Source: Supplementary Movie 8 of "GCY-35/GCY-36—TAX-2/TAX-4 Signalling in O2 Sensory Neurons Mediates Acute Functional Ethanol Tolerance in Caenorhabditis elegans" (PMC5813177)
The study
The authors film worms crawling on agar with or without 500 mM ethanol, and test whether genes acting in the oxygen-sensing neurons URX, AQR and PQR affect locomotion during ethanol exposure.

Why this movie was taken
It is the no-ethanol control for one strain, the double mutant npr-1(ad609); gcy-35(ok769) carrying hkdEx1004, a transgene that expresses gcy-35 in those neurons from the gcy-32 promoter. Its partner movie shows the strain on ethanol. Young adults (nominally 10), kept off food for 30 min, move on agar without bacteria inside a filter-paper ring (inner diameter 1.5 cm) soaked in 20 mM CuSO4 to confine them; the dark border is presumably this ring. Single stereomicroscope view in greyscale; no fluorescence is shown, although the transgene includes GFP. Strain name and "Untreated" are printed in the first frame. Methods: 1 frame per second for 2 min, starting at 10 or 30 min (which one is not stated); playback sped up 10 times. No clock or scale bar.

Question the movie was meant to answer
How do worms of this strain move without ethanol, as the baseline for their speed on ethanol?

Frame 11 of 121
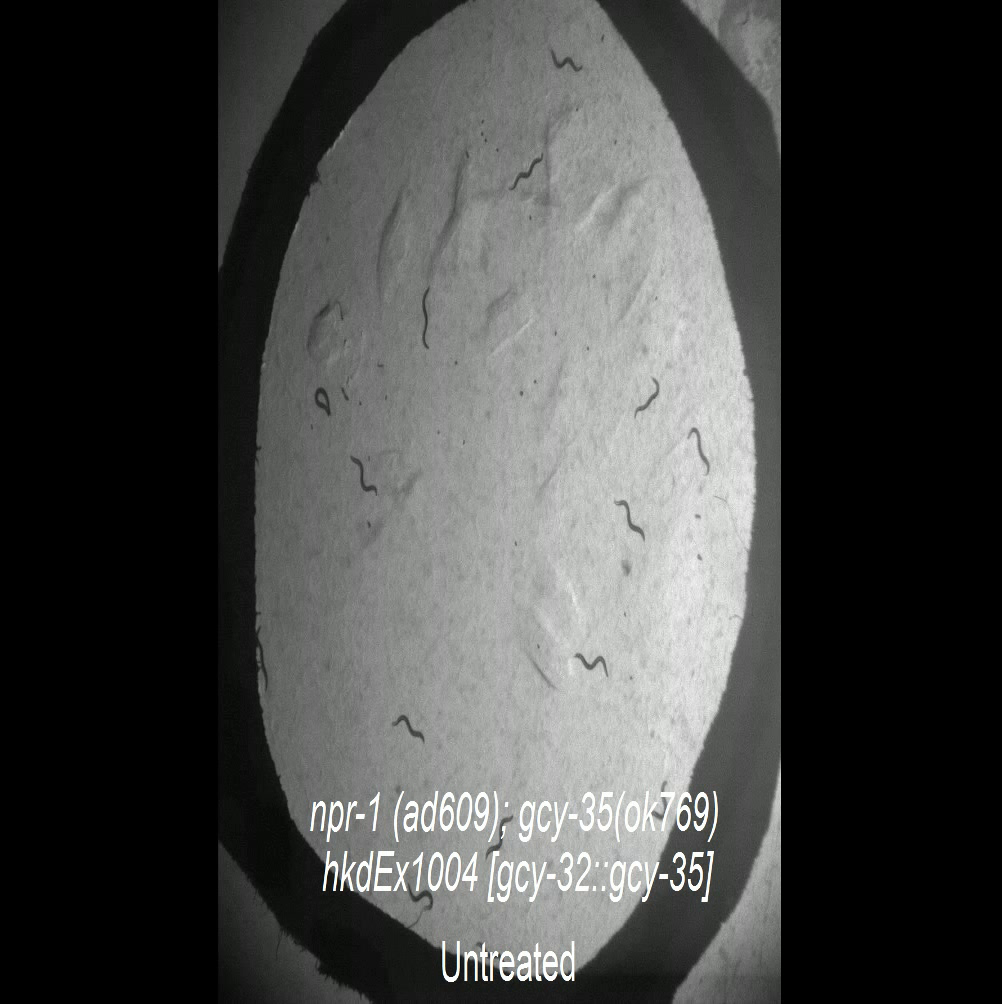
Young adult worms are crawling posture-ready across bare agar, each body held in the dorsoventral wave that drives *C. elegans* locomotion. Normally, cholinergic motor neurons contract body-wall muscle on one side while GABAergic neurons relax the opposite side, and passing these bends along the body pushes the worm over the agar. Most of the dozen or so animals here show one to two smooth bends, so alternating muscle tone looks intact; one still frame cannot give speed or direction. One worm near the arena's side is curled into a closed loop, perhaps a deep reorientation turn. The animals are scattered, with a few at the border, where copper, a repellent sensed largely by ASH neurons, should turn them back.

In URX, AQR and PQR, GCY-35 normally works with GCY-36 as an oxygen-binding guanylate cyclase, whose cGMP opens cation channels. NPR-1 is a neuropeptide receptor that dampens the circuit these neurons feed, notably through the RMG hub. This strain lacks normal NPR-1 function and regains GCY-35 through the transgene, presumably restoring oxygen signalling in those cells. Without ethanol, its crawling provides the baseline for judging how that signalling affects movement during intoxication.

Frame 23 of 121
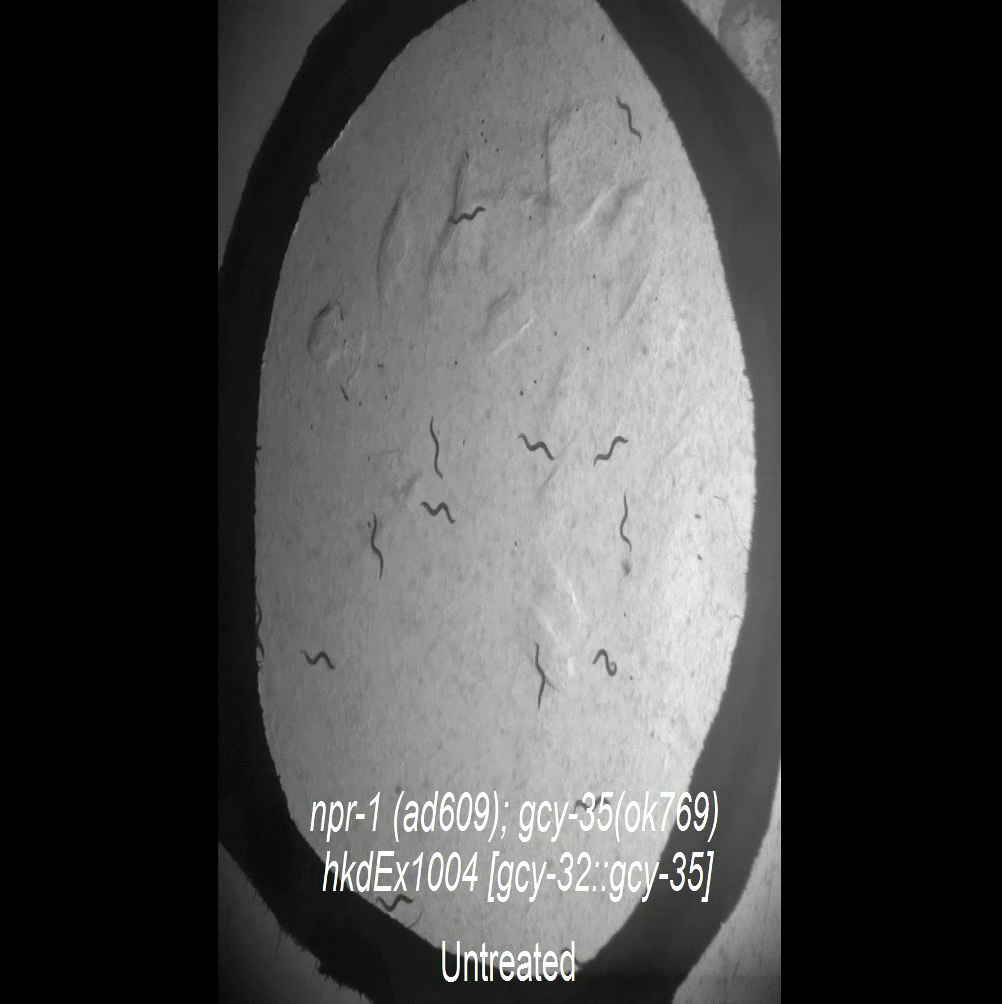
The worms are crawling actively, mostly in forward runs: over about 12 s, most of those in the open arena advance 1.8-2.9 mm, roughly two to three body lengths, with smooth waves. In *C. elegans*, AVB interneurons and B-type motor neurons normally drive such runs.

The looped worm supports the earlier guess of a deep turn: it uncurls within about 2 s, then crawls off in a steady run. Another worm advances, stalls, backs up and now hooks its formerly leading end, probably starting an omega turn. Elsewhere, AVA and A-type motor neurons drive reversals, while SMD and RIV shape the turn that follows. Worms off food first search locally with many sharp turns, then after about 15 min switch to longer runs with fewer turns (PMC4358340). These animals have been unfed for at least 30 min, so long runs with only occasional turns fit that later, wider search.

Two worms meet, touch for a few seconds and crawl apart. Worms lacking NPR-1 function clump on bacterial lawns, but without food this contact does not hold them. One animal remains at the border, so not every worm there is promptly turned inward.

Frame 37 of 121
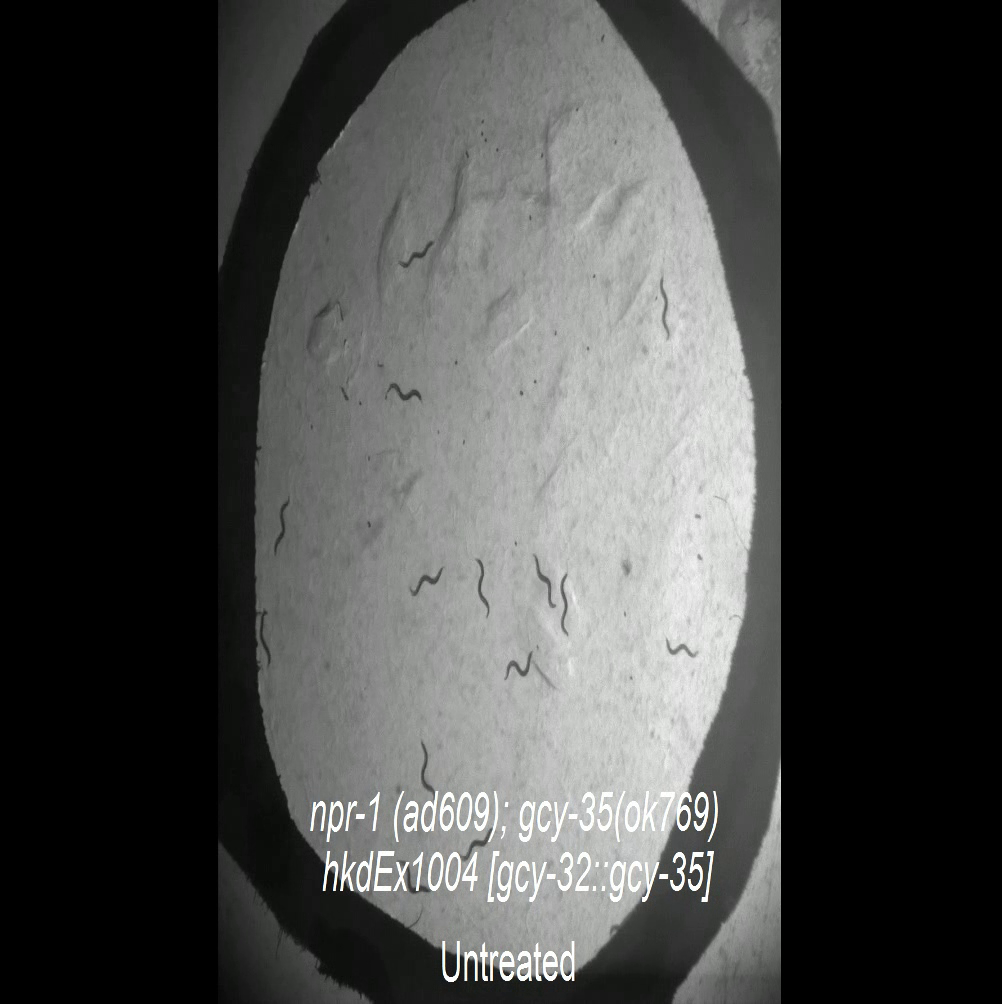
The worms keep exploring in sustained forward runs broken by brief reorientations. Scaled by the ring, which the picture stretches lengthwise (so bend depth should not be compared between headings), several steady runners cover roughly 3 mm in 14 s, about 0.2 mm/s. That shows motor circuit and muscle working well without ethanol, but not how much GCY-35 contributes.

The hooked worm does complete a deep, omega-like turn: it folds, opens within about 5 s of the last note and crawls off on a new course. Another nearly pauses for some 5 s before running again, a reminder that speed varies within individuals.

The worm that had stayed at the border now leaves, while another reaches the edge, bends and aligns with it; copper probably deflects worms gradually as well as by reversal. Several worms brush past or draw alongside each other near the centre, but no clump forms, fitting the earlier reading that contact does not hold without food.

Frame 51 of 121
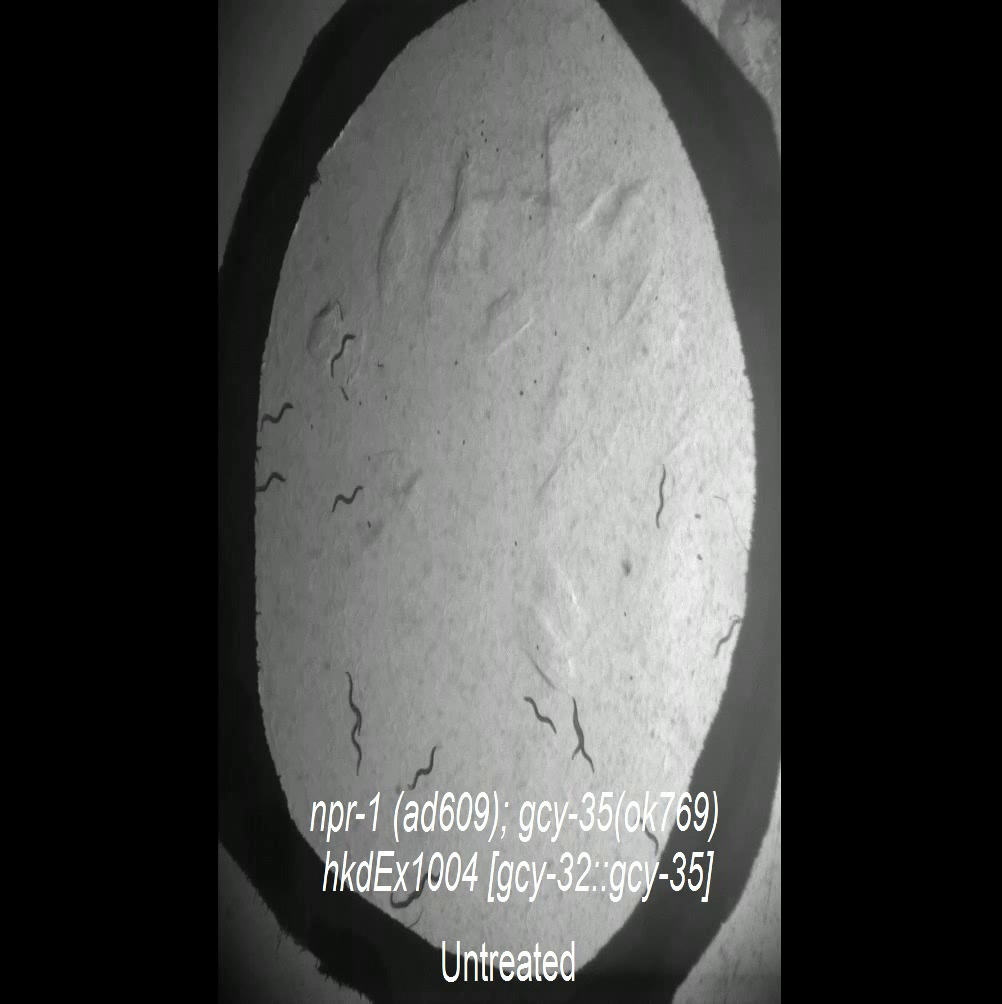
The worms sustain their cruising pace: several steady runners again cover about 3 mm in 14 s, roughly 0.2 mm/s, so untreated baseline speed is holding without obvious fatigue.

One pair near the centre joins along a shared course, travelling end to end and overlapping for about 12 s until their ends begin to fork. This qualifies my earlier view that contact does not hold without food, yet both keep moving, unlike worms settled in a clump. Loss of NPR-1 may favour contact through RMG, but the agar's water film could also bind and align two bodies. A second pair, arriving from opposite directions, now overlaps too.

Near one edge, a worm reverses for a few seconds, hooks deeply and leaves on a new heading, yet reaches the border. Another nears the opposite edge, lingers about 5 s, then turns to follow it. This supports copper acting partly by gradual deflection; ASH probably contributes, but mechanical contact could too.

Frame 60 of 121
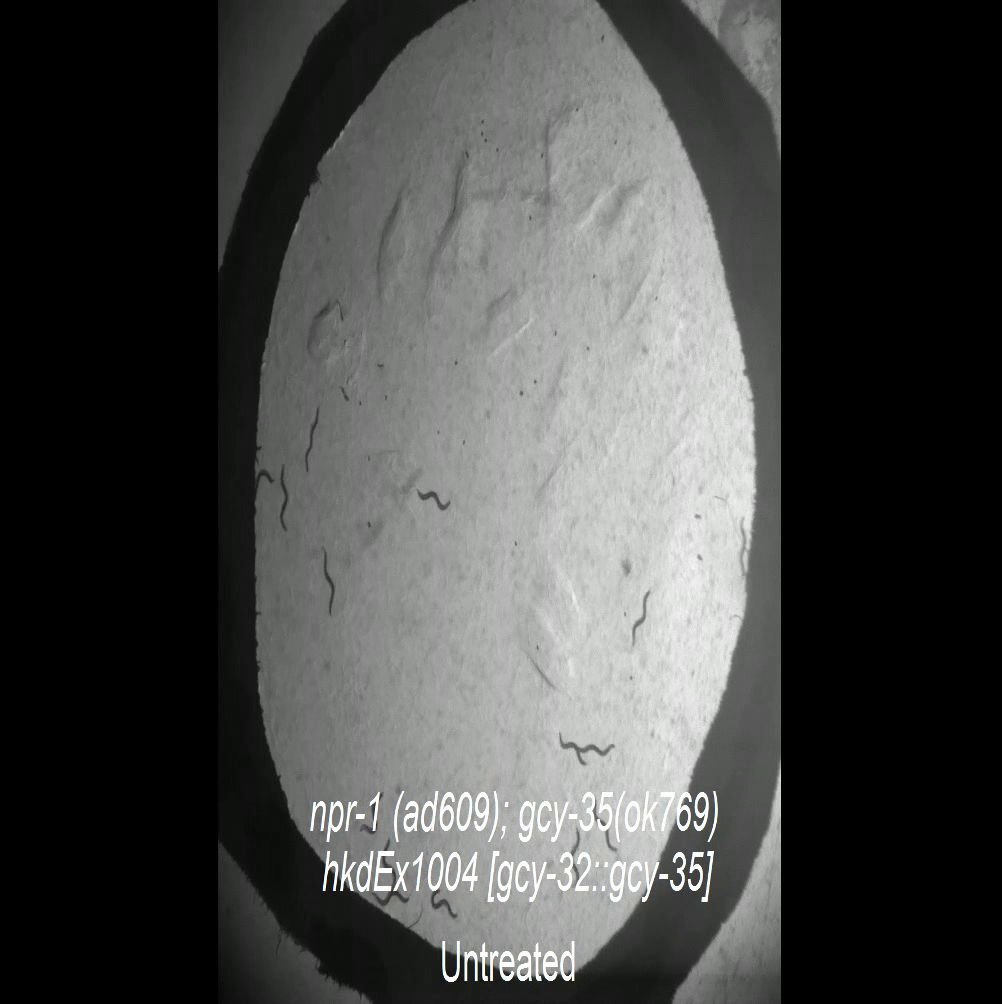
The worms keep cruising at about 0.2-0.3 mm/s, and their contacts now mostly dissolve. The pair that had forked opens from one end into two bodies crawling side by side. A third worm touches its still-joined trailing end for about 3 s, then the pair moves off and separates. A newcomer from the border slides up along one of the pair and next overlaps the third worm, while the pair that met from opposite directions has come apart within about 2 s. Ongoing undulation probably overcomes the water film between bodies. Missing NPR-1 function may still favour contact, but repeated chance meetings could produce the same pattern.

Near the lower border, two overlapping worms part; one then folds into a tight loop and starts opening within about a second, a deep, omega-like turn perhaps prompted by touch or copper. Elsewhere, one worm bends sharply near the edge and runs alongside it, past a neighbour that lingers there with one end tucked under the paper, while another follows the opposite edge. These fit redirection along the barrier, or even entry under it, rather than simple repulsion inward.

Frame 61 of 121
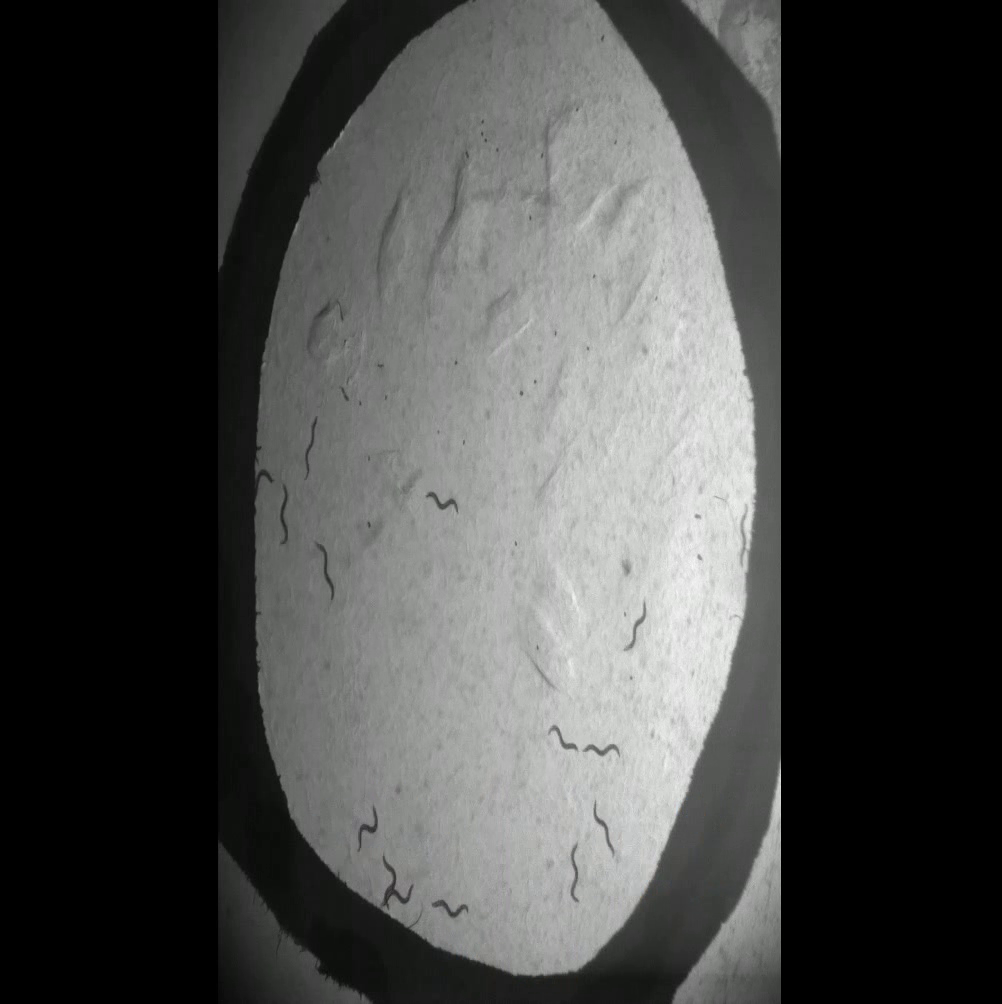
The worms carry on at the same cruising pace in this single second: most of those in the open arena shift by roughly 0.1-0.3 mm with their body waves intact, consistent with the earlier baseline. One second is too short to tell forward runs from brief reversals where heads cannot be distinguished.

The third worm and the newcomer, overlapping a moment ago, slide apart in opposite directions and now lie end to end with a narrow gap. This supports the view that undulatory thrust overcomes the water film, and it gives no sign of the lasting adhesion expected if loss of NPR-1 alone were enough to hold worms together off food.

The worm that had folded near the barrier relaxes its hook into an ordinary travelling wave and advances, so its deep bend has given way to regular alternating contraction. Next to it, another pair remains crossed, while a worm at the opposite edge still lies along the barrier.

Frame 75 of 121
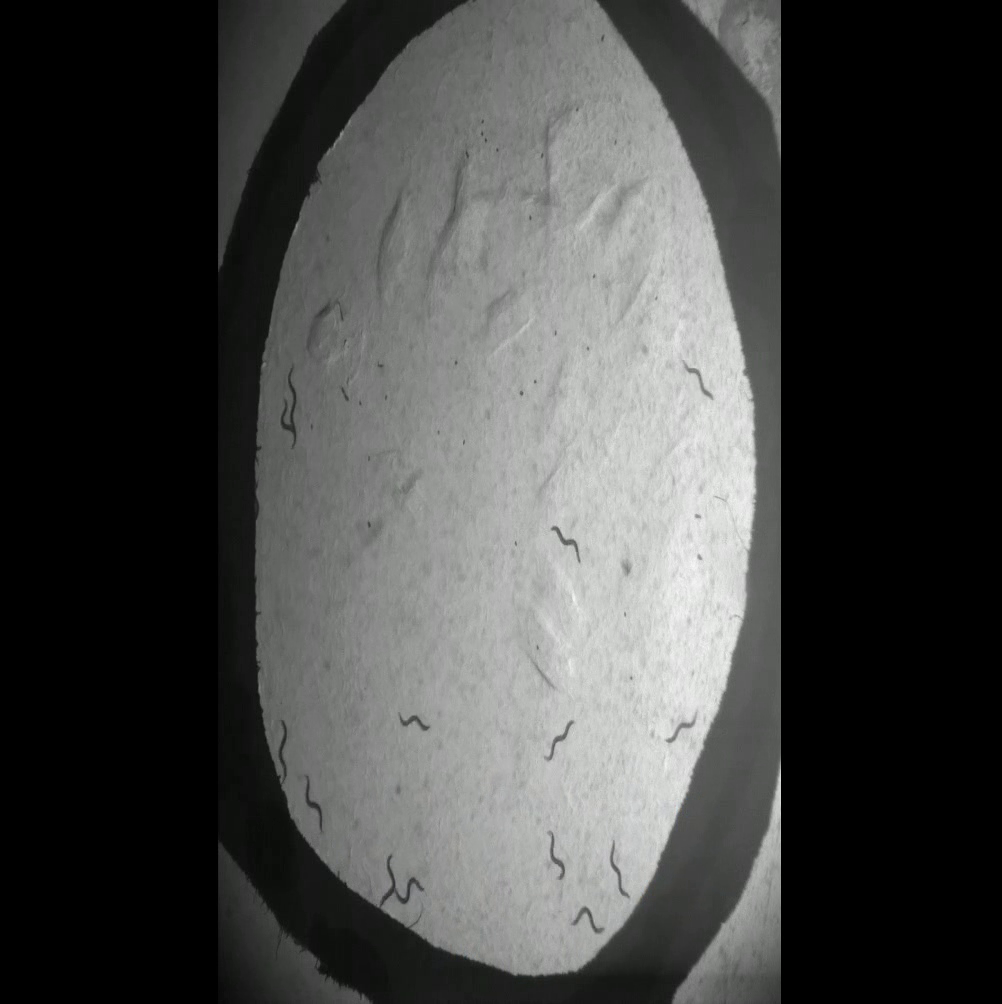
The worms keep cruising untreated: clear runners cover about 2.5 to 4 mm in 14 s, roughly 0.2-0.3 mm/s, so the baseline shows no decline.

One worm now gives a full avoidance sequence: it runs to the lower border, hooks, backs off over about 4 s, curls its formerly leading end into a tight loop and reopens within about 2 s. Copper sensed by ASH is the likely trigger, recruiting AVA for backing and then the turning circuit, although touch is possible. Others instead skirt the edge, and the newcomer from the separated pair only now reaches it. The worm lingering at the side border does the opposite of avoiding: over several seconds it slips under the paper, and only a bulge of its body then shows a little farther along the rim. Neither copper nor touch turned it back.

The crossed pair by the lower border stays joined, barely displaced, for the whole interval, while two worms meeting near the side align and drift together for about 10 s. This weakens my reading that contacts mostly dissolve; missing NPR-1 or the water film could each prolong them.

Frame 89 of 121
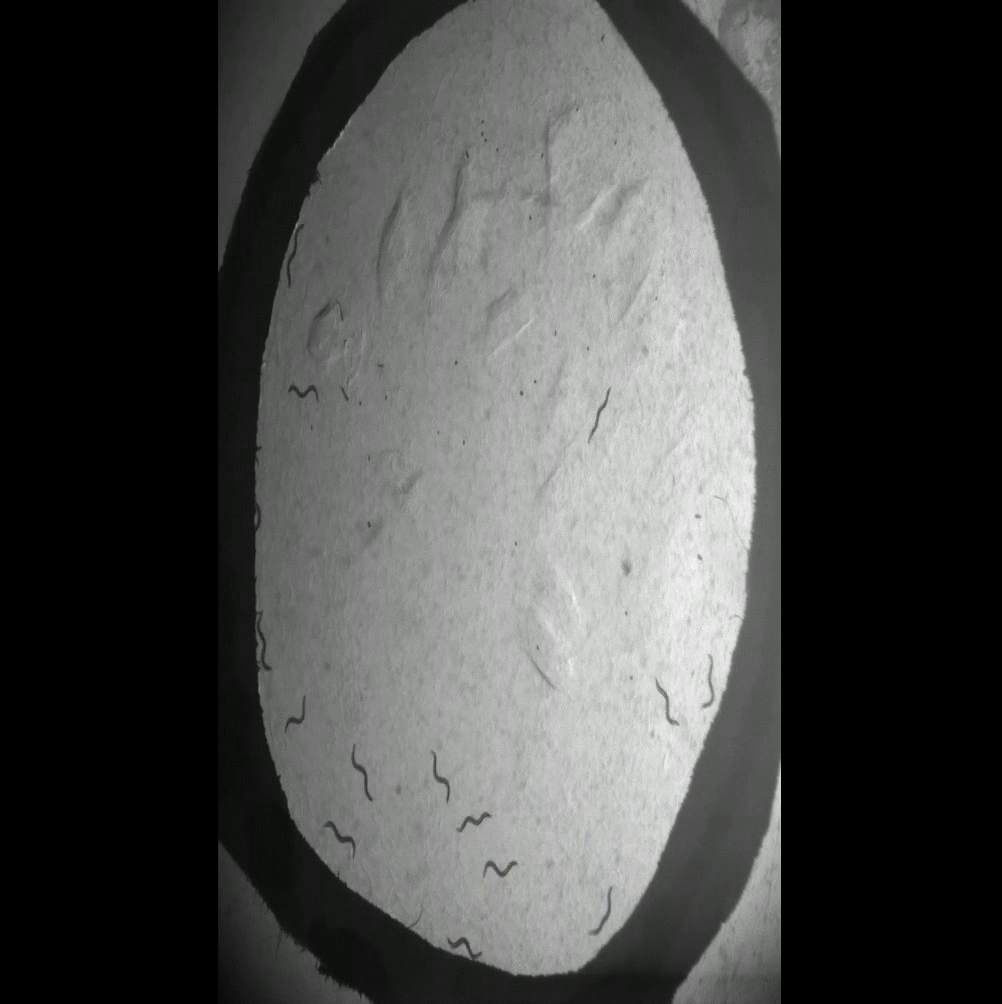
Worms with open agar ahead keep up their baseline pace: the central runner covers roughly 4 mm in 14 s (almost 0.3 mm/s) with regular waves. More animals are now held up at the border or turning, so the typical net displacement falls to about 0.12 mm/s without any sign of motor failure. Their longer contacts now end. The crossed pair by the lower border stays entangled for about another 5 s, then one worm runs inward while the other follows the barrier. The pair near the side also separates, so these contacts are temporary, and muscle thrust probably outlasts the water film. Two other worms meet end to end and part within about 5 s.

Turning takes two forms. One worm from the side pair curls tightly, opens, then curls again before heading inward; another coils near the lower border and leaves within about 2 s. By contrast, a worm near the opposite side swings onto a new course in a shallow arc without folding, probably through biased head bending by motor neurons such as SMD. Copper or touch could have prompted the deep turns; the movie cannot separate them.

The worm that slipped under the paper stays there, a loop of its body showing at the rim almost without moving, so it is probably wedged.

